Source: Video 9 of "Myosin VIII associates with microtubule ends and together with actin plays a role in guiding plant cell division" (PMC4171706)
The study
The authors use the moss Physcomitrella patens and tobacco BY-2 cells to ask what actin and the class VIII myosins do in cell division. Plant cells divide with a phragmoplast, a microtubule-based structure that directs vesicles to the new cell wall (the cell plate). Moss protonemal cells divide without a preprophase band.

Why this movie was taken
It is the untreated wild-type reference for companion movies of a myosin VIII null cell and a cell treated with the actin-depolymerising drug latrunculin B. One dividing wild-type moss cell expresses GFP-tubulin, which reports microtubules, and is stained with FM4-64, a membrane dye used to follow cell plate membrane. Panels from left to right: GFP-tubulin (grey), FM4-64 (grey), merge (GFP-tubulin green, FM4-64 red). Single focal plane, laser scanning confocal. The printed clock runs from 0 to 1044 s in the usable frames; playback is 10 frames per second. Scale bar 5 µm.

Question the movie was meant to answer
In a wild-type dividing cell, where and when does membrane signal appear relative to the microtubules, and how is it distributed over time?

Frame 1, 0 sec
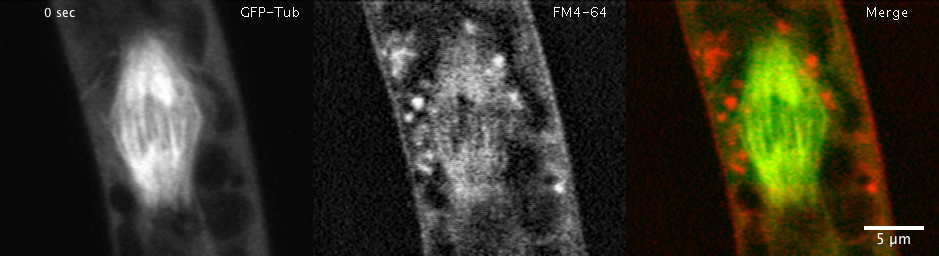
This is a moss protonemal cell, one unit of a tip-growing filament, partway through mitosis. A spindle of microtubules, reported by GFP-tubulin, separates the chromosomes. In plant cells generally, the phragmoplast then forms between the daughter nuclei: two opposed microtubule arrays along which vesicles travel to the midzone, fuse into a cell plate and extend it to the parental wall. With no preprophase band to mark the division site beforehand, this cell must guide the plate by other means, and the study asks whether actin and myosin VIII contribute. This untreated cell sets the normal timing and distribution of membrane delivery, followed with FM4-64.

The cell is now at late metaphase or early anaphase. Its spindle lies along the filament axis, with dense bundles, probably kinetochore fibres, converging toward each pole and sparser microtubules crossing the middle. The dark gaps there may be chromosomes, but they are unlabelled, so the exact stage is uncertain. No cell plate has begun: FM4-64 labels the cell periphery and scattered puncta beside the spindle, probably endosomes or other endomembrane compartments, with no line at the equator. The faint FM4-64 haze over the spindle could be fine endomembranes, or GFP bleed-through.

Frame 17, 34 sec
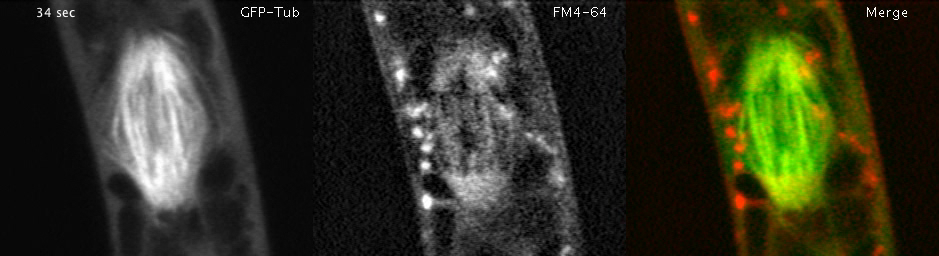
The spindle is probably moving through anaphase, with kinetochore fibres shortening toward the poles while overlapping microtubules take over the space between the separating chromosomes. At the start, dense GFP-tubulin filled both half-spindles around a gapped middle. Now those dense regions have drawn back toward the poles, and long, nearly continuous bundles run through the centre. The spindle widens slightly but barely lengthens, so poleward chromosome movement would explain this better than the poles moving apart. The chromosomes remain unlabelled, so that is an inference. These interzonal microtubules probably help seed the phragmoplast.

Membrane delivery to the division plane has not visibly begun: FM4-64 forms no equatorial line. Its bright puncta shift within seconds but stay mostly in the cytoplasm flanking the spindle, as expected of mobile endomembranes, though some may be crossing the focal plane. The haze now sits mainly at the poles, with faint streaks along the bundles; this match to tubulin keeps both bleed-through and spindle-associated membrane possible.

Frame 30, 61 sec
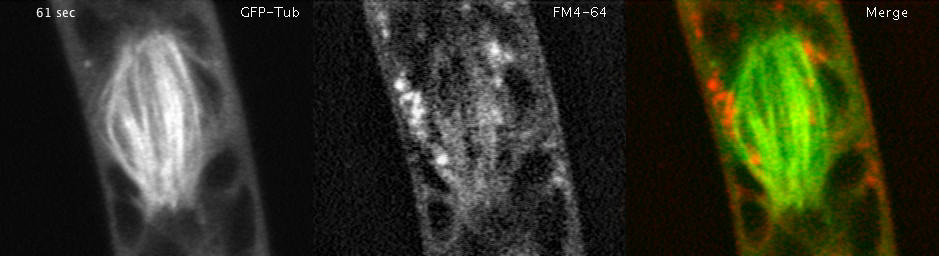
The cell is probably finishing chromosome separation and turning its spindle into an interzonal array, the precursor of the phragmoplast. Over these 27 seconds the dense tubulin caps at both poles fade while the bundles through the middle thicken and brighten, more strongly in the half-spindle nearer one pole. Kinetochore fibres have probably shortened and disassembled, freeing tubulin for interzonal microtubules, although new nucleation and bundling of existing microtubules could also contribute. The array keeps nearly the same length, about 14–15 µm, so there is still little sign of the poles being pushed apart, and it has not yet split into two opposed sets facing a midzone.

The FM4-64 haze shifts with tubulin, leaving the poles and strengthening along the central bundles. That again fits bleed-through or membrane associated with microtubules, so it is not evidence of plate assembly. Bright puncta gather along one flank of the spindle, but they remain outside it, and no equatorial membrane line has formed.

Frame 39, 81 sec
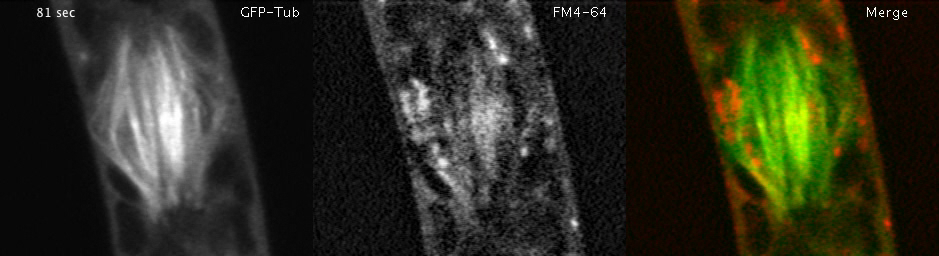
The cell is concentrating its interzonal microtubules around the future division plane, an early step in turning the anaphase spindle into a phragmoplast. GFP-tubulin continues to fade toward both poles while the central bundles brighten, most strongly in one thick bundle off the spindle's axis. This fits loss of polar microtubules together with bundling or new nucleation in the middle, which tubulin intensity alone cannot separate. A few thin outer microtubules bow farther toward the side walls, but the dense body of the array does not widen (about 7–8 µm), and it shows little clear lengthening. It has no distinct midzone gap or two opposed sets yet.

The FM4-64 haze gathers gradually in the same central region, brightest where tubulin is brightest. Vesicles could be starting to accumulate there, but the haze still runs along the bundles rather than across them, so bleed-through remains as likely and no plate can be called. The bright puncta stay outside the array; those on one flank rearrange into a ring, probably endomembranes around an unlabelled organelle or small vacuole.

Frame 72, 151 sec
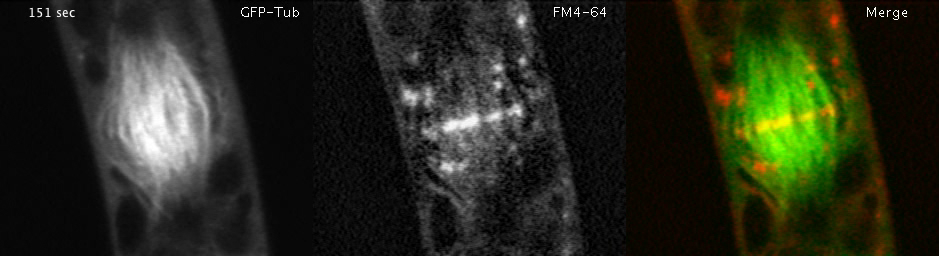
The cell has begun building its cell plate, with membrane arriving while the array is still maturing from spindle remnant to phragmoplast. FM4-64 condenses into a patch at the array's centre by about 93 s, becomes a fuzzy equatorial band by 104 s, and then sharpens and spreads outward into a segmented line about 7 µm long, still short of the side walls. GFP-tubulin shows only a faint crest there, 4–6% above its flanks, far too weak to cause the line by bleed-through; some of the central haze at 81 s was probably early vesicles. The narrowing line fits vesicles being captured at the midzone and beginning to fuse, though single vesicles are unresolved. Its uneven segments suggest patchy delivery or fusion.

Meanwhile the microtubules pull back from the poles and fill in evenly, making a shorter, denser barrel. The faint midzone crest fits the antiparallel overlap known in phragmoplasts (PMC5371999), so membrane gathers before any dark gap separates two tubulin arrays. The line lies roughly perpendicular to the filament axis.

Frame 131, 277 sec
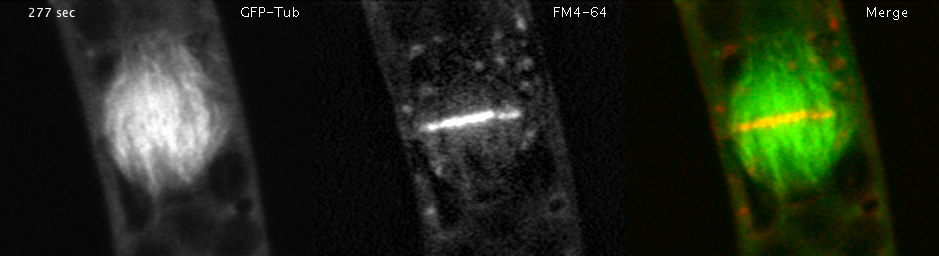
The cell is consolidating its cell plate and extending it at one margin. There a faint, beaded membrane tail runs beyond the bright segments to within about 1.5 µm of the wall by 180–210 s, and the bright plate then fills in behind it; the other end stays about 3 µm from its wall. The segments merge into a nearly continuous band about 8 µm long. Continued vesicle delivery and fusion would explain this. The brightening is not just display contrast, because the displayed background falls meanwhile. Small gaps close and reappear, including one near an end now, so the young plate is probably still an uneven, perforated membrane network, though slight focus shifts could add to the effect.

The phragmoplast shortens along the filament axis and rounds up as its polar ends recede and its flanks fill out. Polar microtubules are probably depolymerising while new ones form nearer the plate. The faint midzone crest of GFP-tubulin fades without a dark gap replacing it, so membrane consolidates before two opposed arrays are resolved. Puncta around the array look dimmer, mostly because FM4-64 display contrast falls, so this cannot show that they supplied the plate.

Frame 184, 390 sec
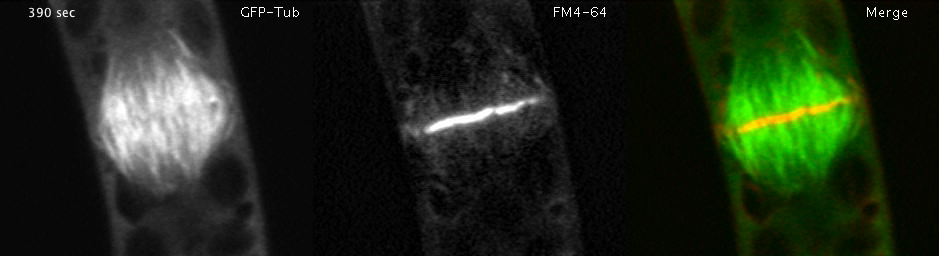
The cell is widening its cell plate again, at first slightly at both margins and then mainly toward one side wall. The bright FM4-64 line grows from about 8 µm at 281 s to about 9.4 µm by 350 s. By 370 s a separate membrane patch lies beyond a small gap at one end, and by 390 s dim, beaded membrane bridges to within about 1 µm of that wall, while the bright plate still ends about 2 µm short. This fits new vesicles fusing at the margin and then joining the existing disc, though a tilted edge leaving the focal plane could look similar. The opposite bright end advances little, with only faint membrane between it and its wall.

Phragmoplast microtubules appear on the leading side first: from about 330 s, bundles splay out from that flank and converge toward the cortex near the plate's edge, and the array then bulges there. They probably guide the expanding margin. In this study's model, myosin VIII and actin help steer such peripheral microtubules, but neither is labelled here. No midzone gap is obvious by eye, but tubulin along the plate is now about 6% dimmer than beside it, so two opposed arrays are starting to separate. Cytoplasmic puncta look nearly gone mainly because display contrast has fallen.

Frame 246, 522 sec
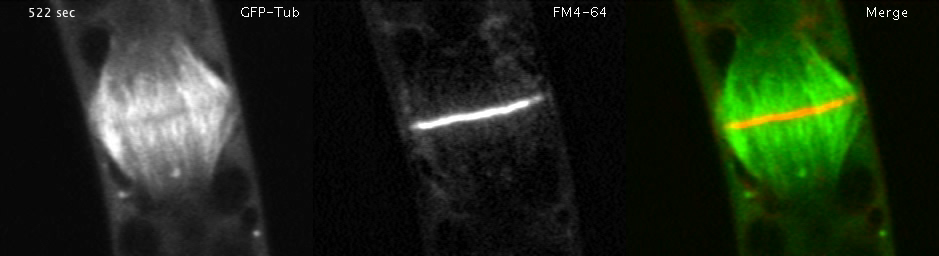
The cell is bringing both plate margins closer to the parental walls while its phragmoplast resolves into two opposed arrays. The lagging end of the bright FM4-64 line creeps outward by about 1 µm, to about 1 µm from its wall. On the leading side the beaded membrane bridge dims by about 411 s and then fills in, so that the line is solid to within about 0.8 µm of the wall by about 510 s. This fits a loose membrane network that gains vesicles, or an edge moving into focus. Neither margin has reached its wall.

The last dim gap within the plate closes by about 440 s, as expected if the perforated network is filling in, but the line is still gently wavy, so the sheet has not yet flattened.

GFP-tubulin along the plate falls from about 7% to 10% below its flanks, enough to show by eye as a thin dark midzone at the plate's centre between about 477 and 522 s. Central microtubules dim while bright bundles persist on the flanks and angle toward the plate's edges. Microtubules are probably disassembling where the plate is older and being maintained at its growing margin, as in Arabidopsis (PMC11074315).

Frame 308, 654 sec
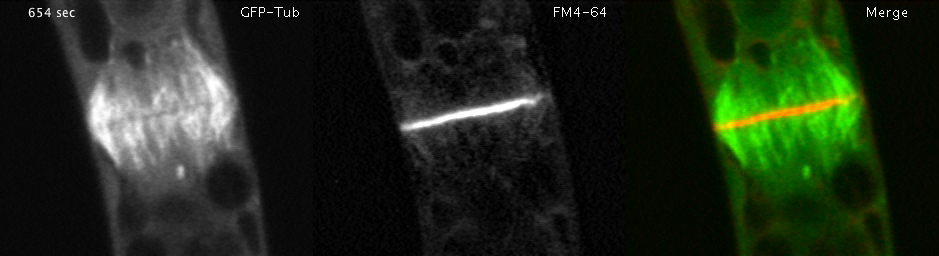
The cell finishes its cell plate's outward growth on one side while the other side stalls. The formerly lagging margin reaches the parental wall by about 575–595 s and stays there, bright and solid. The opposite margin, which led earlier, barely advances: its FM4-64 tip remains dimmer, beaded and about 0.8 µm short of the wall. Vesicle fusion there is probably incomplete, although a tilted edge leaving the focal plane would look similar. Even on the finished side, contact cannot show that plate and plasma membrane have fused. The plate also flattens into a straight line, which fits the membrane network maturing into a sheet.

The phragmoplast shortens toward the plate and breaks into ragged clumps of microtubules, mostly from about 588 s, fitting continued depolymerisation at its polar ends. The dark midzone, now about 14% below its flanks, spans more of the plate's centre, while dense bundles persist at both margins. Microtubules thus outlast arrival at the wall, perhaps supporting late delivery or attachment. Vacuoles, outlined faintly by FM4-64, move in as the array retreats. In one daughter, a tubulin-poor round body without a membrane rim emerges on the spindle axis beyond the array from about 590 s, probably the re-forming nucleus.

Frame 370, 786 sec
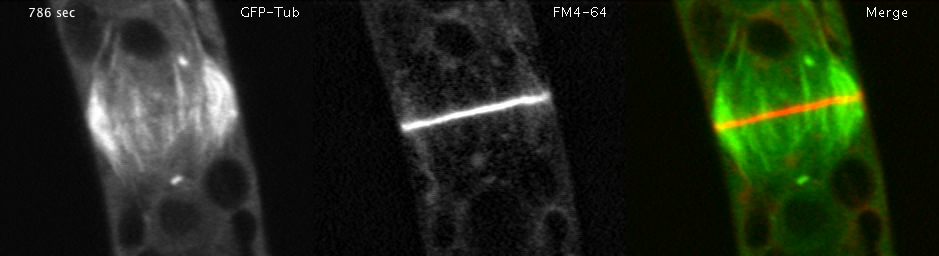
The cell is completing its cell plate at the slower margin while clearing phragmoplast microtubules from the older centre. The stalled, beaded FM4-64 tip covers its last 0.7 µm mostly between about 730 and 765 s and is then solid to the parental wall. Late vesicle fusion probably closed this last stretch, though a tilted edge coming into focus remains possible, and attachment to the plasma membrane is still unproven. The rest of the plate straightens a little further.

Central microtubules thin to a few separate bundles, and the dark midzone persists between what remains of the two arrays. Dense flank arrays still meet both plate edges, supporting the idea that microtubules persist where the plate joins the wall. From about 720 s, thin microtubules also extend from the flanks away from the plate, perhaps the start of interphase arrays.

In one daughter a round vacuole, rimmed by FM4-64, enlarges steadily, by expanding or by entering the focal plane. In the other, the probable nucleus becomes a clearer tubulin-poor disc without a bright rim, on the axis beyond the array. A compact tubulin spot lies between it and the phragmoplast, with another in the opposite daughter; their identity is unclear.

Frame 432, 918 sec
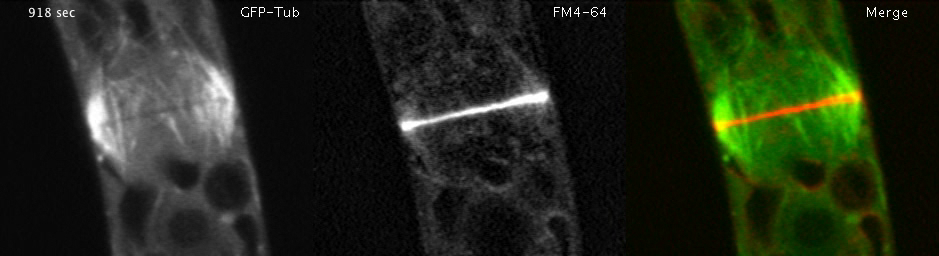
The cell's plate now spans from wall to wall, and the phragmoplast is being dismantled from the centre while its margins hold. The FM4-64 line keeps its length and straightness, and both ends thicken to about 1 µm at the walls against 0.5–0.6 µm in the middle. This fits late membrane delivery or joining to the plasma membrane, though fusion is still unproven.

Central microtubules dwindle to short, isolated bundles in diffuse GFP-tubulin, probably mostly unpolymerised subunits. The dense arrays at both margins keep nearly the same length and width, so microtubules remain well after the plate reached the walls. The thin dark line across the centre persists although few microtubules border it, so it now probably marks the plate itself excluding tubulin.

Between the array and the probable daughter nucleus, a tubulin-free body appears by 808 s and expands; its FM4-64 rim, clear by about 850 s, makes a vacuole more likely than a plastid. The nucleus is now an FM4-64-free sphere of about 6 µm, with GFP-tubulin in its outer part and a tubulin-poor core that may be the nucleolus. The compact tubulin spots leave view one after the other, through disassembly or focus.

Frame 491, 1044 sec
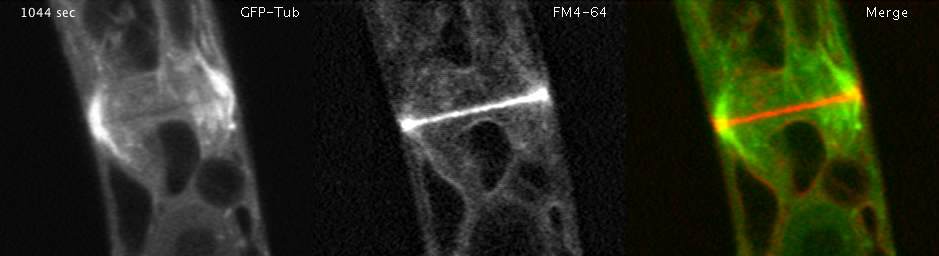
The cell has essentially partitioned its cytoplasm, and vacuoles are moving into the space the phragmoplast is giving up. Central microtubules fade into diffuse GFP-tubulin by 1044 s, while the thin dark line along the plate persists, supporting the view that the plate itself excludes tubulin. One margin array shortens to about 4 µm along the filament axis, while the other keeps its length of about 5 µm and sends thin microtubules into one daughter. Both remain bright at the walls almost 280 s after the plate spanned the cell. They may support attachment or wall maturation; slow disassembly is also possible.

The FM4-64 line stays straight and continuous, with ends now about 1.2 µm thick against 0.5 µm in the middle, so membrane collects where plate meets wall, though fusion with the plasma membrane remains unproven.

In one daughter, the vacuole changes shape and comes from about 4 µm to just over 1 µm from the plate by 980 s. From about 1002 s, a similar body in the other daughter approaches to about 4 µm. Cytoplasmic FM4-64 rises by about 30% relative to the background outside the cell, so dye internalisation probably adds to the larger rise produced by display contrast.

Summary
The dividing moss cell converts its spindle into a phragmoplast, whose microtubules probably guide vesicles to the division plane, where they fuse into a cell plate. From 0 to 81 s, GFP-tubulin leaves the poles and concentrates in central bundles, as expected through anaphase, although the chromosomes are unlabelled. FM4-64 gathers at the midzone by about 93 s and forms an equatorial band by 104 s, where tubulin is slightly enriched, as in overlapping microtubules. The segmented plate becomes nearly continuous by 277 s, about 8 µm long, while the array becomes a shorter, denser barrel. Tubulin along the plate falls below its flanks from about 340 s and shows as a dark midzone by 477–522 s. Outward growth is uneven: one margin reaches the wall by about 575–595 s, the other is solid to it by about 765 s. Microtubules are lost mainly from the centre and persist at the margins. By 1044 s a straight membrane, thickened at both walls, spans the cell, vacuoles have moved toward it and a probable daughter nucleus has re-formed. Fusion with the parental plasma membrane is unproven.

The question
The movie answers this clearly for one optical plane of one cell, and partly in general. At 0 and 81 s, membrane puncta flank the spindle; the central haze follows tubulin and could include bleed-through. From about 93 to 151 s, plate membrane appears at the middle of the interzonal array, before two opposed arrays are distinguishable. It begins as a patch, becomes an uneven line (151–277 s), sends dim, beaded membrane toward one wall first (390 s), and flattens mainly after 522 s. It ends continuous and thicker at both walls (1044 s). FM4-64 display contrast falls until about 550 s and then rises, and the plate is clipped from about 277 s, so early brightening is real but later brightness does not measure delivery. Vesicle fusion and wall attachment are not resolved.

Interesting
1. The margin that leads at 390 s stalls about 0.8 µm short of its wall for nearly four minutes (about 490–725 s) and finishes last. Expansion and final closure may be separately controlled at each edge. I am fairly sure of the sequence, but a tilted plate could mimic the asymmetry. Fast three-dimensional imaging of many cells would test this.

2. Microtubules remain at both margins almost 280 s after the plate spans the cell, while the centre is cleared and the plate thickens at the walls. They may support membrane attachment or wall maturation, or simply disassemble slowly. I am sure of the persistence but not its function. Depolymerising them locally after wall contact, with photoactivatable inhibitors, and checking closure and wall deposition would help.

3. Probable vacuoles approach as the array retreats (about 808–1044 s), to just over 1 µm from the plate in one daughter but only to about 4 µm in the other. The phragmoplast may keep them away from the growing plate. My confidence is moderate, since they could also enter the focal plane. A vacuolar membrane marker, imaged in three dimensions with early or delayed microtubule loss, would test exclusion.

